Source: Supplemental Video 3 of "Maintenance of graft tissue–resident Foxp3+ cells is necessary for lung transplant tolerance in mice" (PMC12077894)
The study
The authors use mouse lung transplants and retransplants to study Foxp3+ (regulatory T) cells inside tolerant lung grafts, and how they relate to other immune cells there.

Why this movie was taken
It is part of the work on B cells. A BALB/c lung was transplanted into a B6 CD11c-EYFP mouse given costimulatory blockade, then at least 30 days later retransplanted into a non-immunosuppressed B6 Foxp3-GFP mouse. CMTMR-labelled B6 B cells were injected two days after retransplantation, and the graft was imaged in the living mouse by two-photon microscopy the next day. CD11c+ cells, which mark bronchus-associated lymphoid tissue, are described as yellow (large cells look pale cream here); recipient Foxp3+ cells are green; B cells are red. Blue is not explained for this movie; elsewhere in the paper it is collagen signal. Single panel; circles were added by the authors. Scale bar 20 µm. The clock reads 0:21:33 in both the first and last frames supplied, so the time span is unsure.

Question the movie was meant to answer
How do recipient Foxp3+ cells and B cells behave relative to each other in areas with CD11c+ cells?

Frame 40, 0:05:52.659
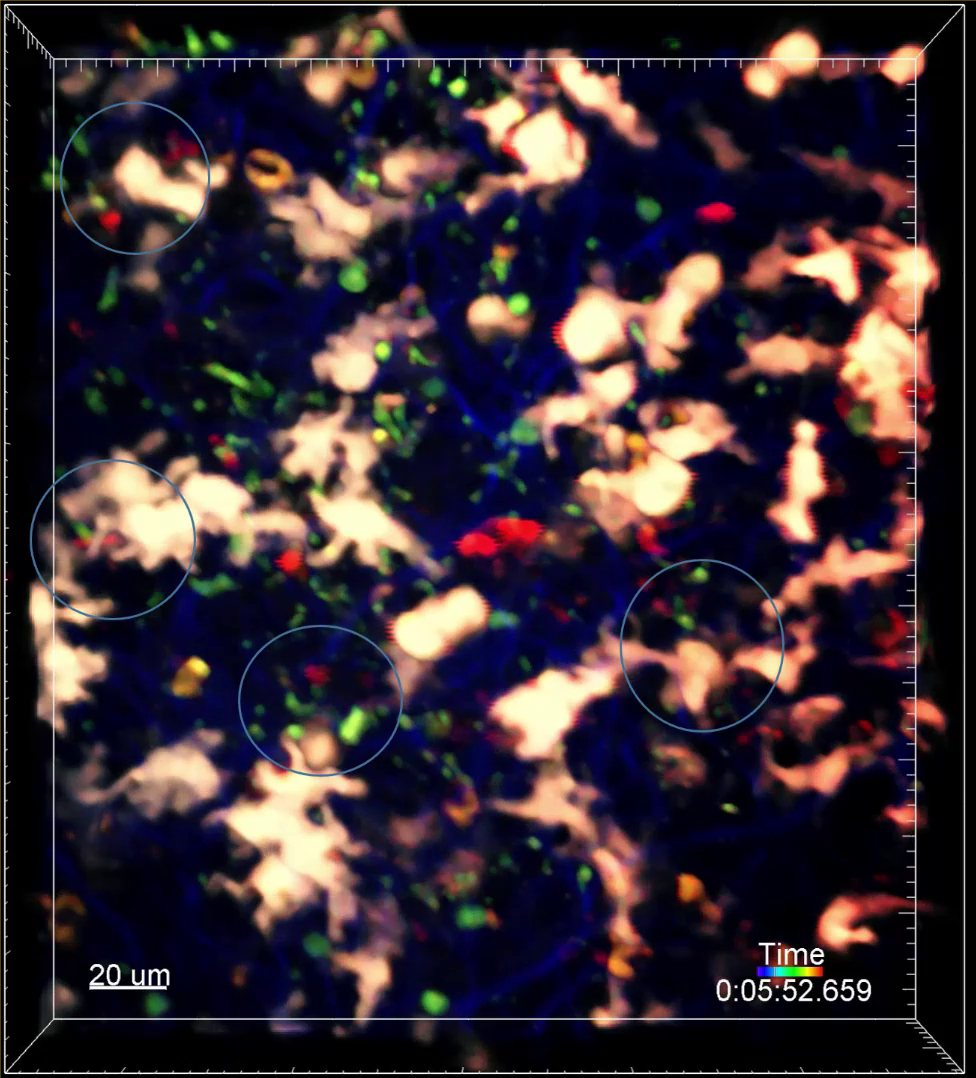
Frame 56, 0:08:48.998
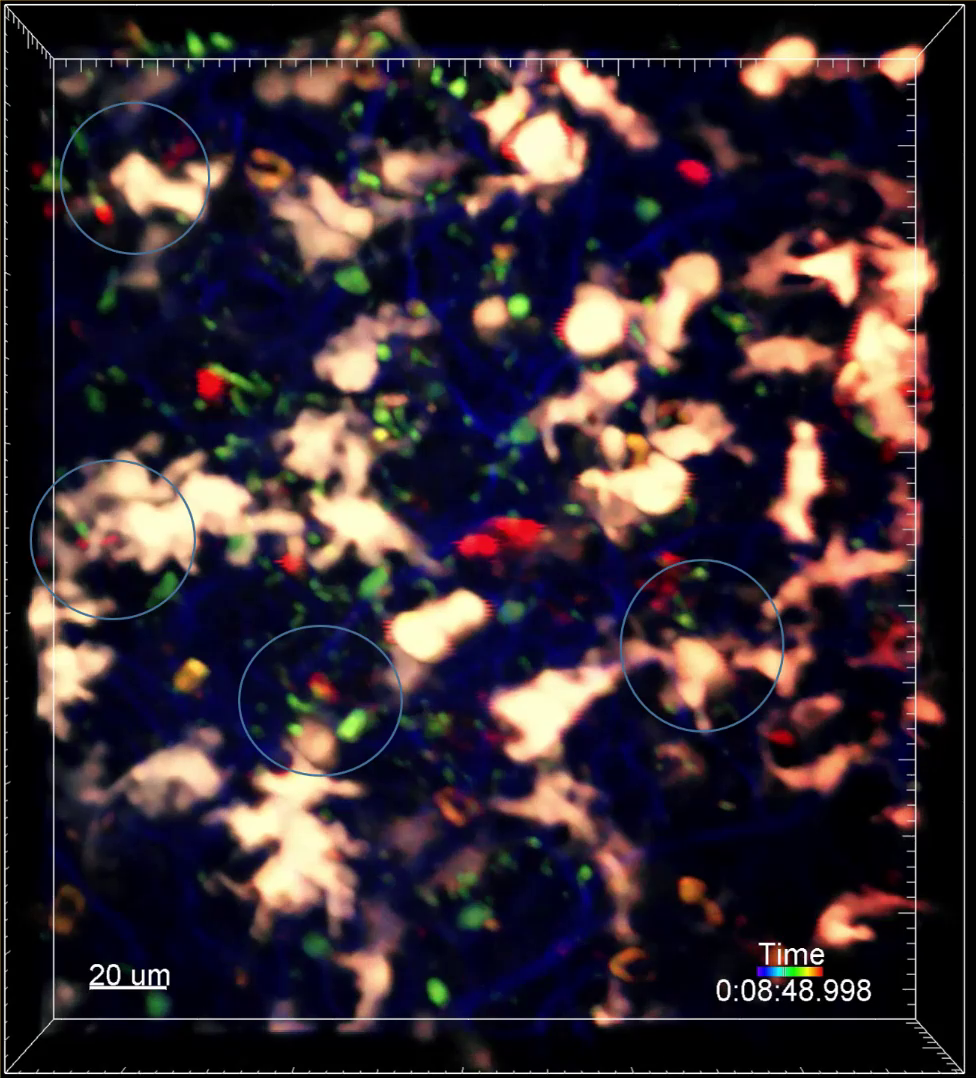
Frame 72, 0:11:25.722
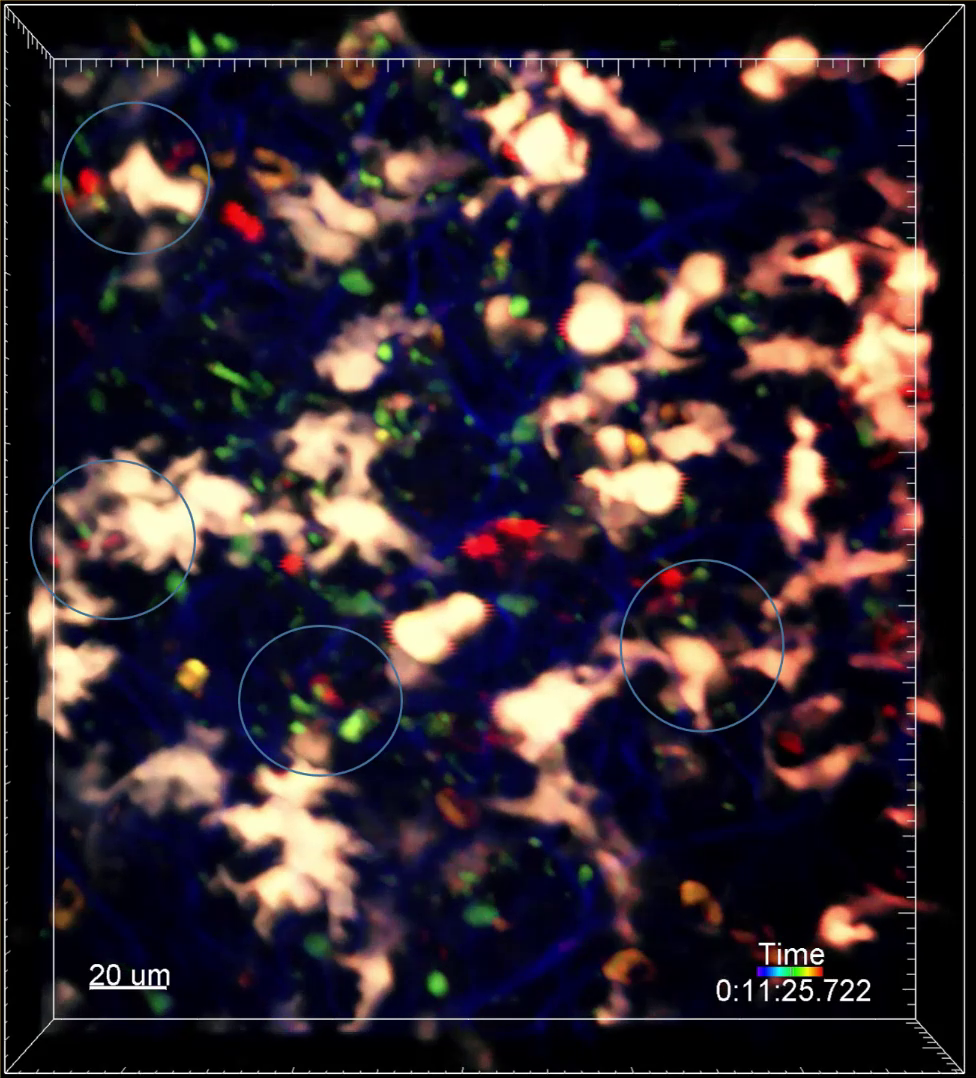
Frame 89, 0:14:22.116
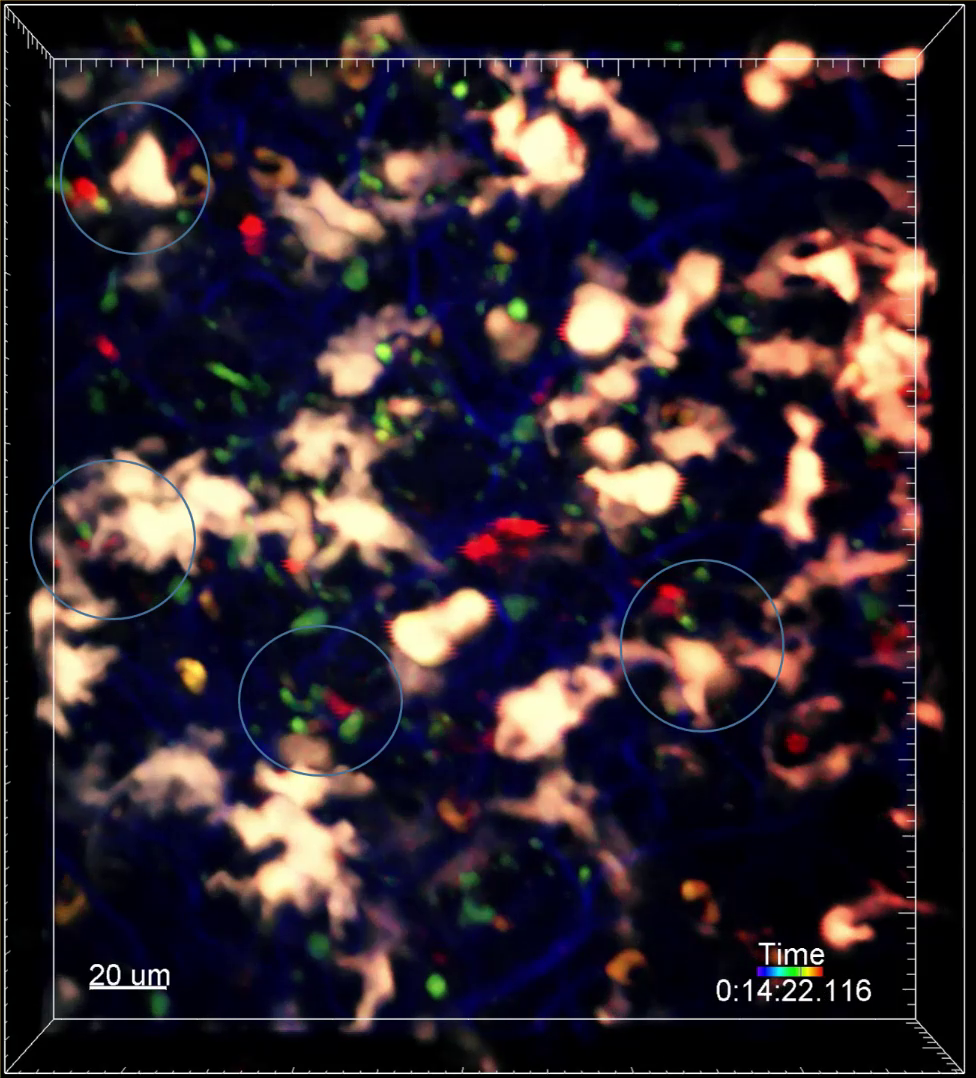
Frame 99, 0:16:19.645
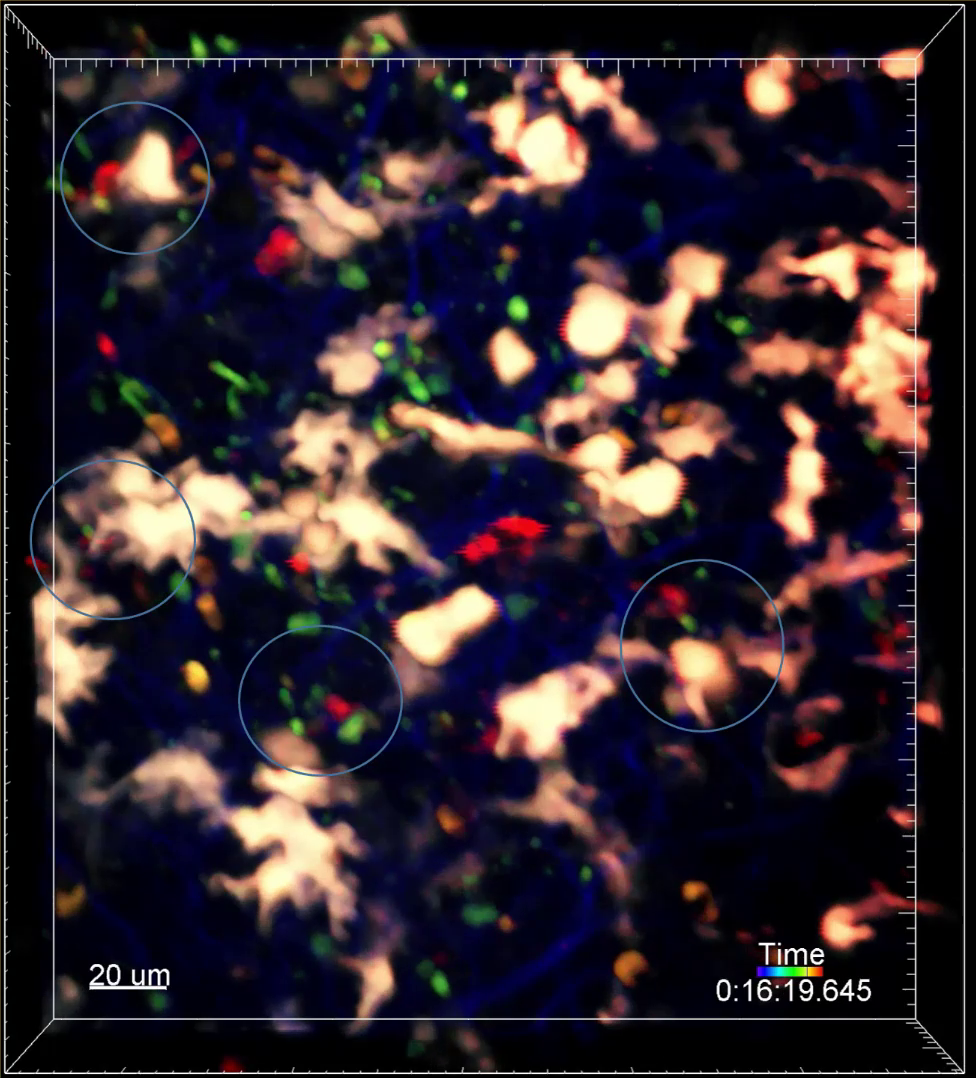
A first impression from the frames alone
One B cell goes from a Foxp3+ neighbour, to a position between Foxp3+ and CD11c+ cells, to the CD11c+ surface. Frames: the B cell becomes clear by about 3:35, stays beside a Foxp3+ cell for over ten minutes while shifting around it, lies between that cell and the CD11c+ cell near 16:19, then moves up the CD11c+ flank while the Foxp3+ cell stays put. Inference: this is an ordered handover rather than a fixed three-cell unit, so a regulatory T cell could influence a B cell before or during antigen sampling. Chance crawling in a crowded niche, or overlap at different depths, could look the same.

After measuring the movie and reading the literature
One B cell switches neighbours in tolerant lung
In a tolerated mouse lung graft, one labelled B cell (1 of 11 moving red objects tracked) stayed beside a small green-yellow spot, probably a regulatory T cell, for about 14 minutes and then crawled onto a CD11c+ cell, an order that chance crawling in this crowded field could also produce.

The limits come first. Contact in depth, signalling and the identity of the green-yellow neighbour could not be tested from this rendered movie, and the one chance test that could be run does not support a handover. The full sequence was seen in 1 of 11 motile red tracks.

The sequence itself is there. In the upper-left circle a red B cell fades into view at about 3:16, already touching a small green-yellow spot in projection, which suggests that it rose from another depth. It stays within about 1 um of that spot for 13.7 min and crosses over it in frames 56-60. At about 16:00 it stretches so that its front lies on the bright CD11c+ cell while its rear is still on the spot. After about a minute the rear lets go, and the cell slides up the CD11c+ flank until the movie ends, 5.6 min after first touch. Drift, splices and a cell swap do not explain this.

The interpretation is weaker. The neighbour is yellower than about 95% of green objects even before the B cell arrives, although the authors mark this pair as a Foxp3+/B contact in Fig. 5A. The CD11c+ cell was only 2-6 um away all along. When the track is re-placed at random beside other green objects, 9-13% give the full order, and 25% of departure directions stay on the CD11c+ cell. One event at those odds cannot show a handover.

Some results lean the other way. Of the 11 tracks, 3 touched green then CD11c+ and none the reverse. But two of the three had only 2-3 acquisitions beside green, and 3 to 0 gives a sign-test p of 0.25. The other two movies have no B cells.

The authors report prolonged Foxp3+/B interactions in CD11c+ areas and show this very pair; in the passages, legend and panel I examined they do not describe what the B cell does next. The nearest measured comparison is lymph-node imaging in which no Tfr-B contact exceeded 7.5 min. The 14 min dwell is longer, but cells, tissue and contact definition differ.

My reading is ordinary crawling in a crowded niche, with true or near contacts in a clean but uninformative order. What would change it is a set of B cells tracked in the z-stacks that leave Foxp3+ cells for CD11c+ cells more often than the reverse, and more often than re-placed tracks do.

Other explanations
(1) Ordered Treg-to-APC handover that conditions the B cell before antigen sampling: about 8%. For: clean order with about 1 min overlap; 3 forward and 0 reverse tracks. Against: the full form is 1 of 11; 9-13% by random placement; the other two forward tracks had only brief green contact; no functional readout; polyclonal naive spleen B cells.
(2) Projection overlap with no real contact for one or both legs: about 12%. For: the imaged volume is 40 um deep, the cell fades in, and it crosses the spot with colour mixing. Against: it bends and follows the CD11c+ outline.
(3) The 'Foxp3+ neighbour' is a CD11c-EYFP fragment or an autofluorescent body: about 10%, and compatible with the main explanation. For: red/green 0.88, 96th percentile, static, on a dim cream body. Against: the authors put an arrow on this pair in Fig. 5A as a Foxp3+/B contact, and a few other counted green objects are equally yellow.
(4) Drift or a splice: rejected. Identity swap with the dim red object: unlikely, the bright cell is continuous.

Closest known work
Nearest: PMC12077894 (source, opened by keyword): same movie and same B cell/Foxp3+ pair, reported as prolonged contact. Left as new: only the measured dwell and the later CD11c+ leg, in 1 cell.
PMC6146081 (opened): intravital two-photon of follicular regulatory T cells and germinal-centre B cells in lymph node. Most contacts were under 5 min and no Tfr contact exceeded 7.5 min; contacts were checked in 3D. Same: Treg-B contact in vivo. Differs: tissue, antigen-specific germinal-centre B cells, and no CD11c+ leg in the passages read; here about 14 min, in projection only.
PMC12882814 (opened): Treg contacts with CCR7+ dendritic cells in tumours, median 5.6 min, 13.4 min after anti-PD-1. Differs: no B cells tracked in the passages read.
PMC3767606 (opened): Tregs make dynamic contacts with dendritic cells carrying naive T cells in lymph node slices; a three-cell setting with T cells, not B cells.
PMC9981149 and PMC11835794 (opened by keyword): Tfr repression of B cells, and a BALT review; no such sequence found in the passages read.
Seen only as search results: PMC6450362, PMC10967387.

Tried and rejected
Splices and repeats: frames 1-6 are the end image, and duplicates were removed before timing. Drift: 1.6 um over the movie. Identity swap: the bright cell is continuous, though a dim red object appears beside the contact in many frames from 54 to 99. A first field-wide search was dominated by static red fringes on CD11c+ cells at the right edge; filtering for motion and position gave the 11 tracks. These are red objects, not all proven B cells, and some tracks are short. My earlier reading that no second case existed was too strong: two weak same-order tracks exist. Other movies: no B cells.

